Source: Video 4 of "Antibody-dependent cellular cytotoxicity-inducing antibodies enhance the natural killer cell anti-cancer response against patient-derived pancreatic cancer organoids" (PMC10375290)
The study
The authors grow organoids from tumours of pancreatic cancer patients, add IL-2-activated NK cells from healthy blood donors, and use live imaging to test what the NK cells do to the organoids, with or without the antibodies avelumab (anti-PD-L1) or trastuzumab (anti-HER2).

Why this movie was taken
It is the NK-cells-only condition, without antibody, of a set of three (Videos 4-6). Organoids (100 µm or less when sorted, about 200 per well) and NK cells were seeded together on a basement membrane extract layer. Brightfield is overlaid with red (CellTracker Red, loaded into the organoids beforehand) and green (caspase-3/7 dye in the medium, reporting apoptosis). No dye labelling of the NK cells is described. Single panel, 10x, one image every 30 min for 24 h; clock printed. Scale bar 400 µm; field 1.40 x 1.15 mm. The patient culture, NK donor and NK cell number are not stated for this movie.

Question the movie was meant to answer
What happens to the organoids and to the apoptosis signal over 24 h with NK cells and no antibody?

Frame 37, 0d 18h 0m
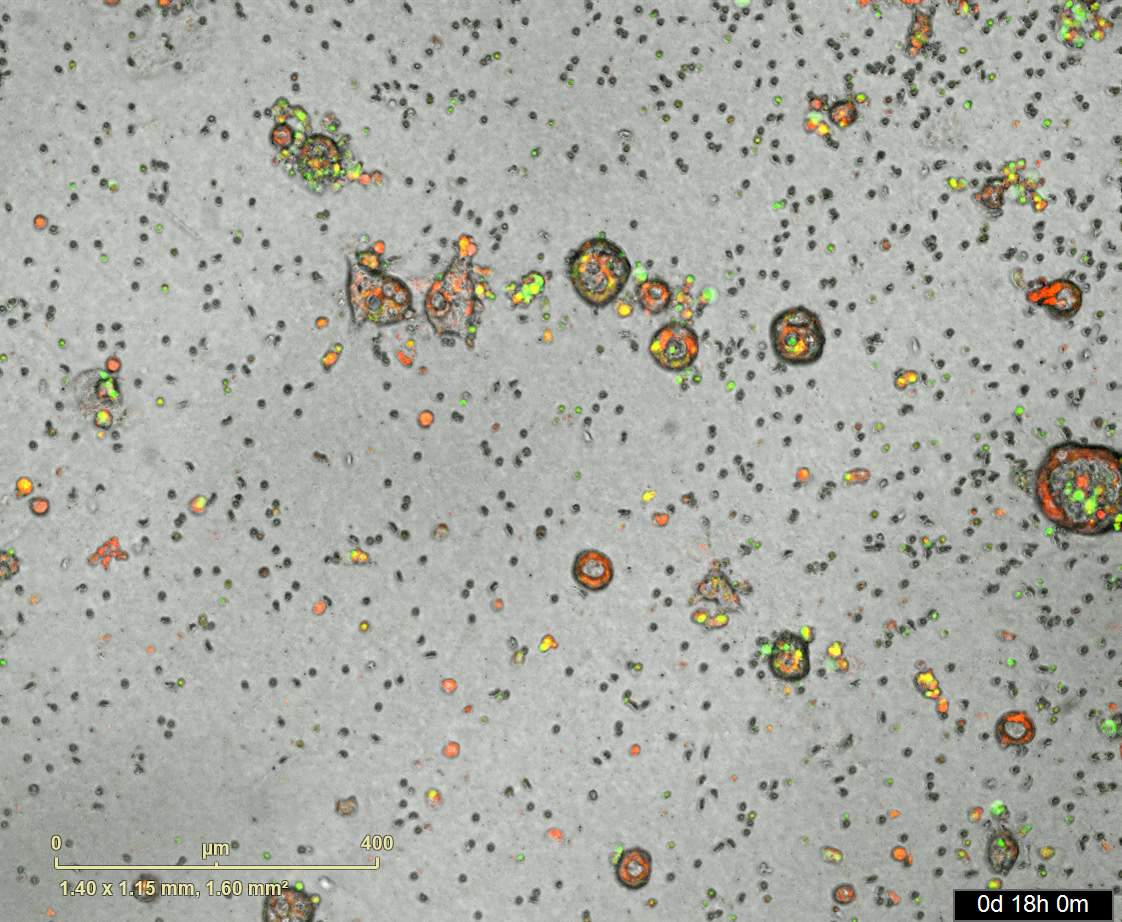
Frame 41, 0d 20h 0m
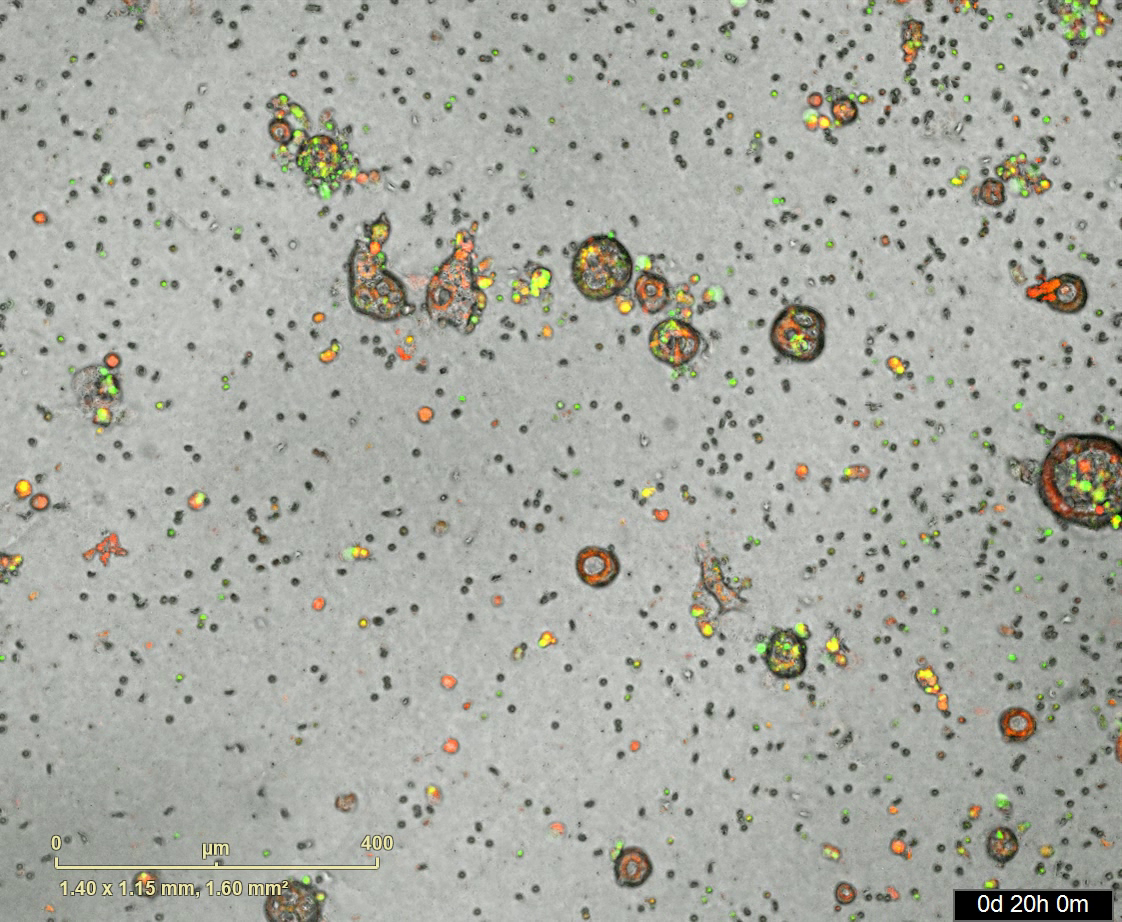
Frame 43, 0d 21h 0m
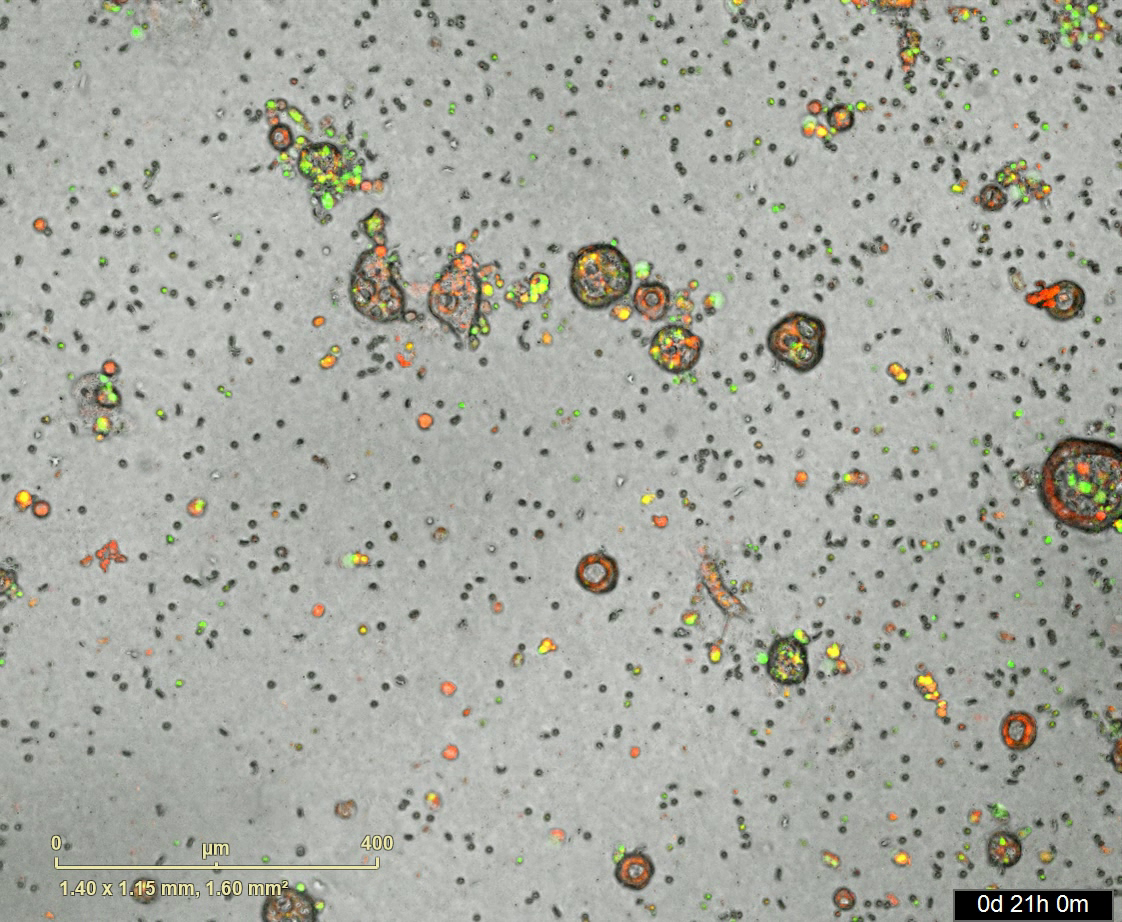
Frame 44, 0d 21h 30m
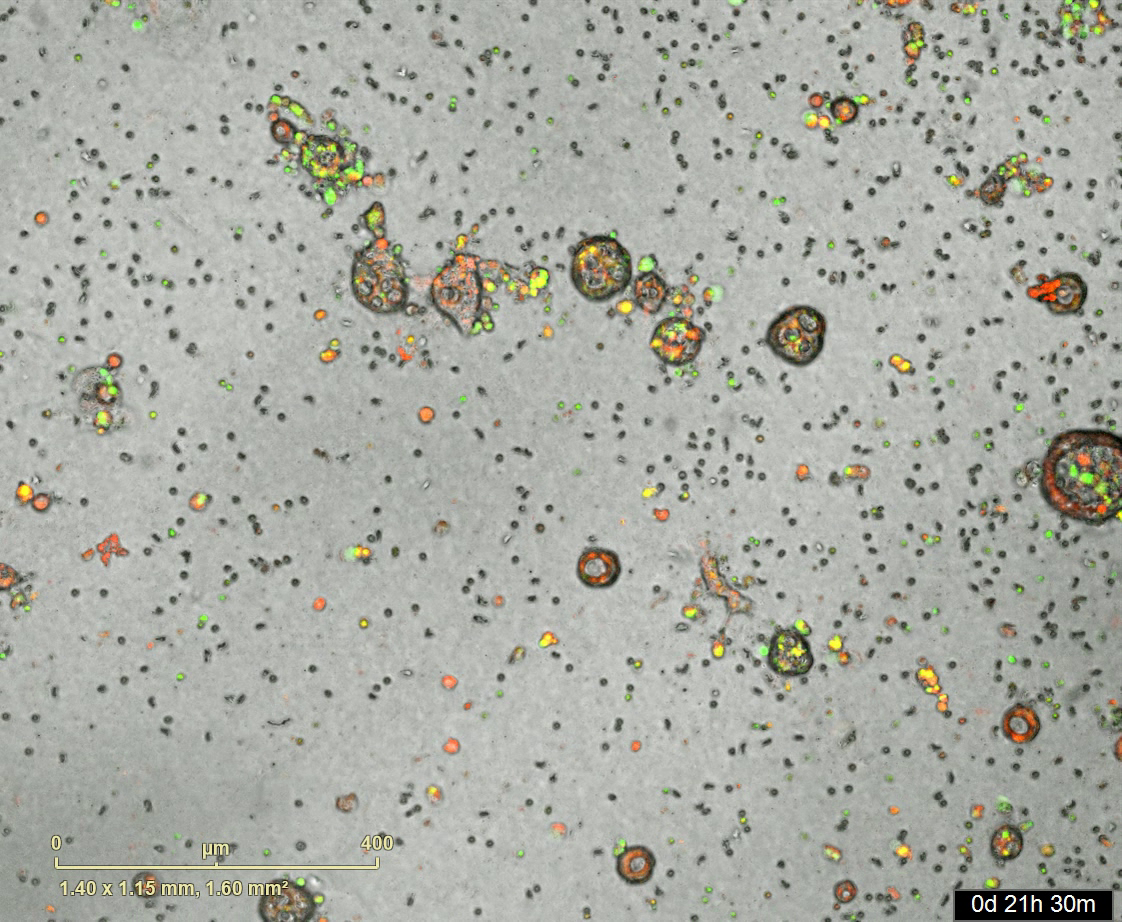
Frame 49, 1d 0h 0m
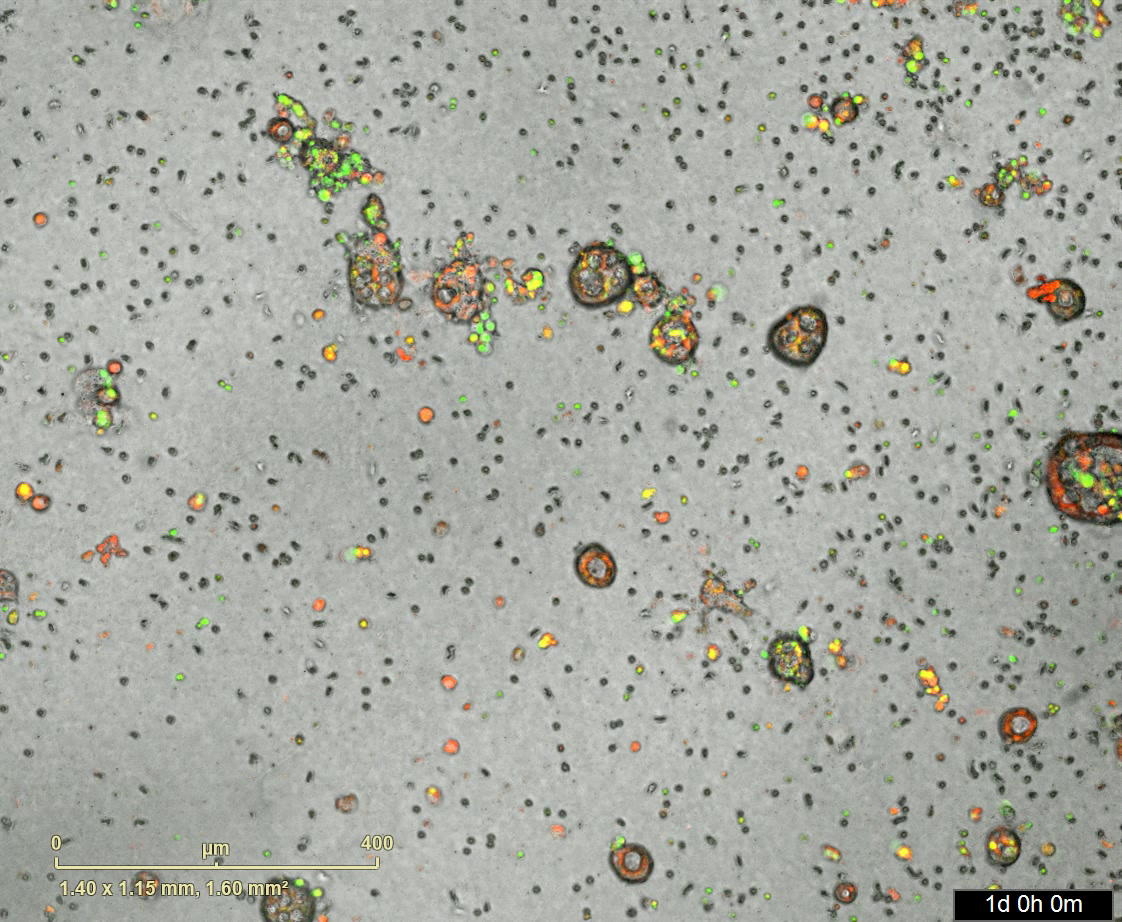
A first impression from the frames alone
Internal caspase-3/7 signal rises, then almost vanishes while the wall stays closed. Seen: internal caspase signal peaks near 19h (about twice that at 18h) and is nearly gone by 22h30. The wall stays thick and the chambers become clearer, with reversible lobing between. The largest organoid still shows luminal caspase signal in the same frames, which argues against a field-wide loss of focus or brightness. Established: dyes of this class usually bind DNA after cleavage and tend to persist, as they do in the shed bodies elsewhere in this field. Inference: the epithelium may have cleared its dead cells by engulfment and degradation, expelled them, or diluted the signal as the dead cells ruptured into the lumen. True recovery of cells after caspase activation is a more remote possibility. An organoid that cleans itself would make an endpoint caspase reading underestimate the killing it had suffered.

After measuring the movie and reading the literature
A closed tumour organoid loses its death signal
In one closed pancreatic tumour organoid kept with natural killer cells, a patch of cell-death dye peaked at 19 hours and had almost gone from the image by 22.5 hours, while the organoid stayed closed and its outline grew; whether the dead cells were cleared or only left the imaged plane cannot be told.

In this movie one organoid of a tumour culture kept with NK cells brightens with caspase dye and then dims. It lies just beyond the end of the chain. Its internal green builds from about 15 h, spikes at 19 h, and by 22.5 h the bright part is under 1% of its peak. Without a threshold the green only falls back to its 15 h level, and it rises slightly again at 24 h. The rim stays closed, the outline lobes and rounds again, and its area grows. The observation is therefore confirmed, for one organoid and one episode.

The field does not share the loss. Green bodies elsewhere keep a median of 97% over 3.5 h, and field green rises to the end. Of four other bright organoids, two fall by 14-21% and two rise. Of five tracked closed objects with strong internal signal in six movies, only this one lost it.

The cause is untested. A z-stack, a corpse label or the unsubtracted channel would decide it, and none exists here. My best guess is that cells died in or beside a lumen and broke down there: foci become a ring of fragments round a small chamber, which then looks clear, and nothing green appears outside the rim. Pancreatic cancer organoids without NK cells are known to do this (PMC11269295). Yet corpses in the largest lumen of this field persist. Rotation out of the plane is almost as likely: chambers rearrange, red also falls, the peak is a single frame, green returns a little, and the videos were exported after background subtraction. Unchanged sharpness argues against defocus of the whole organoid, not against rotation. Engulfment is possible but unseen, and recovery of caspase-active cells has no support. Nor does the movie show that an NK cell caused this death.

The paper comes close. Supplementary Figure 2 shows an NK-treated organoid with dense signal at 24 h that is larger and nearly free of it at 48 h, and the text says survivors expand. Figure 4D seems to show this very organoid at 0, 12 and 24 h, so its peak falls between panels. Figure 5 averages broadly rise, so such losses do not dominate a culture. What remains is a modest caution: for this organoid a 24 h image misses an episode of internal death, while the authors' area-under-the-curve measure would partly catch it. It is an example of a known kind of event, not a new process.

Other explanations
1) Rotation or rearrangement took the cluster out of the imaged plane and background subtraction removed the blur: about 37%. For: single-plane 10x imaging, videos exported after background subtraction; chambers and red pattern rearrange in the same hours, the one-frame spike, the fall in red and the late rebound. Against: organoid sharpness unchanged (brightfield Laplacian 9.3-12.5, red 0.09-0.12), which tests whole-organoid defocus and not rotation; smoothing at 8 px still falls 51.5 to 8.6, so blur without subtraction is not enough; a pale diffuse green balloon nearby stays displayed, although its sum also falls 11.7k to 8.1k. Not excluded.
2) Engulfment and digestion by neighbouring epithelial cells: about 11%. Known in other epithelia; nothing here shows it.
3) Expulsion: about 4%. Sideways exit not seen; vertical exit untested.
4) Field-wide loss of focus, brightness or display scaling: about 3%. Against: checks.
5) True recovery of caspase-active cells: about 3%. Cells cannot be followed singly; no support.

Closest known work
Nearest, opened in part: PMC11269295, live caspase-3 reporters in pancreatic cancer organoids; central cells die in place, are moved through the lumen network and 'end up degrading over time'; also apical and basal elimination. Same: tumour type, caspase reporter, death linked to lumens, corpse loss. Different: no NK cells, summed slices. What is left as new here is only one timed example (about 3.5 h) in an NK co-culture, of unproved cause. PMC10375290 (opened in part): source, above. PMC8771540 (opened in part): T-cell engagers on colon cancer organoids with the same kind of caspase dye under confocal; no self-clearing in the passages read. PMC12520373 (opened in part): NK killing of spheroids by PI; no transient in the passage read. Abstracts only: PMC13181137 (prostate epithelium engulfs apoptotic neighbours), PMC8410835 (reversible sublethal T-cell damage), PMC5216131 (caspase-3 driven secondary necrosis).

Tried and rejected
Fixed-position tracking of foci was dropped as a control because foci in the largest organoid drift and give false losses; whole-object sums replaced it. A search for single bodies that fade in place mostly found moving bodies, so it sets only a loose ceiling. Field-wide dimming, whole-organoid defocus and stage drift do not explain the loss. Sideways exit not found. Pure blur fails, blur plus subtraction is not excluded. The Video 2 candidate was looked at and not accepted. Literature searches: checks.

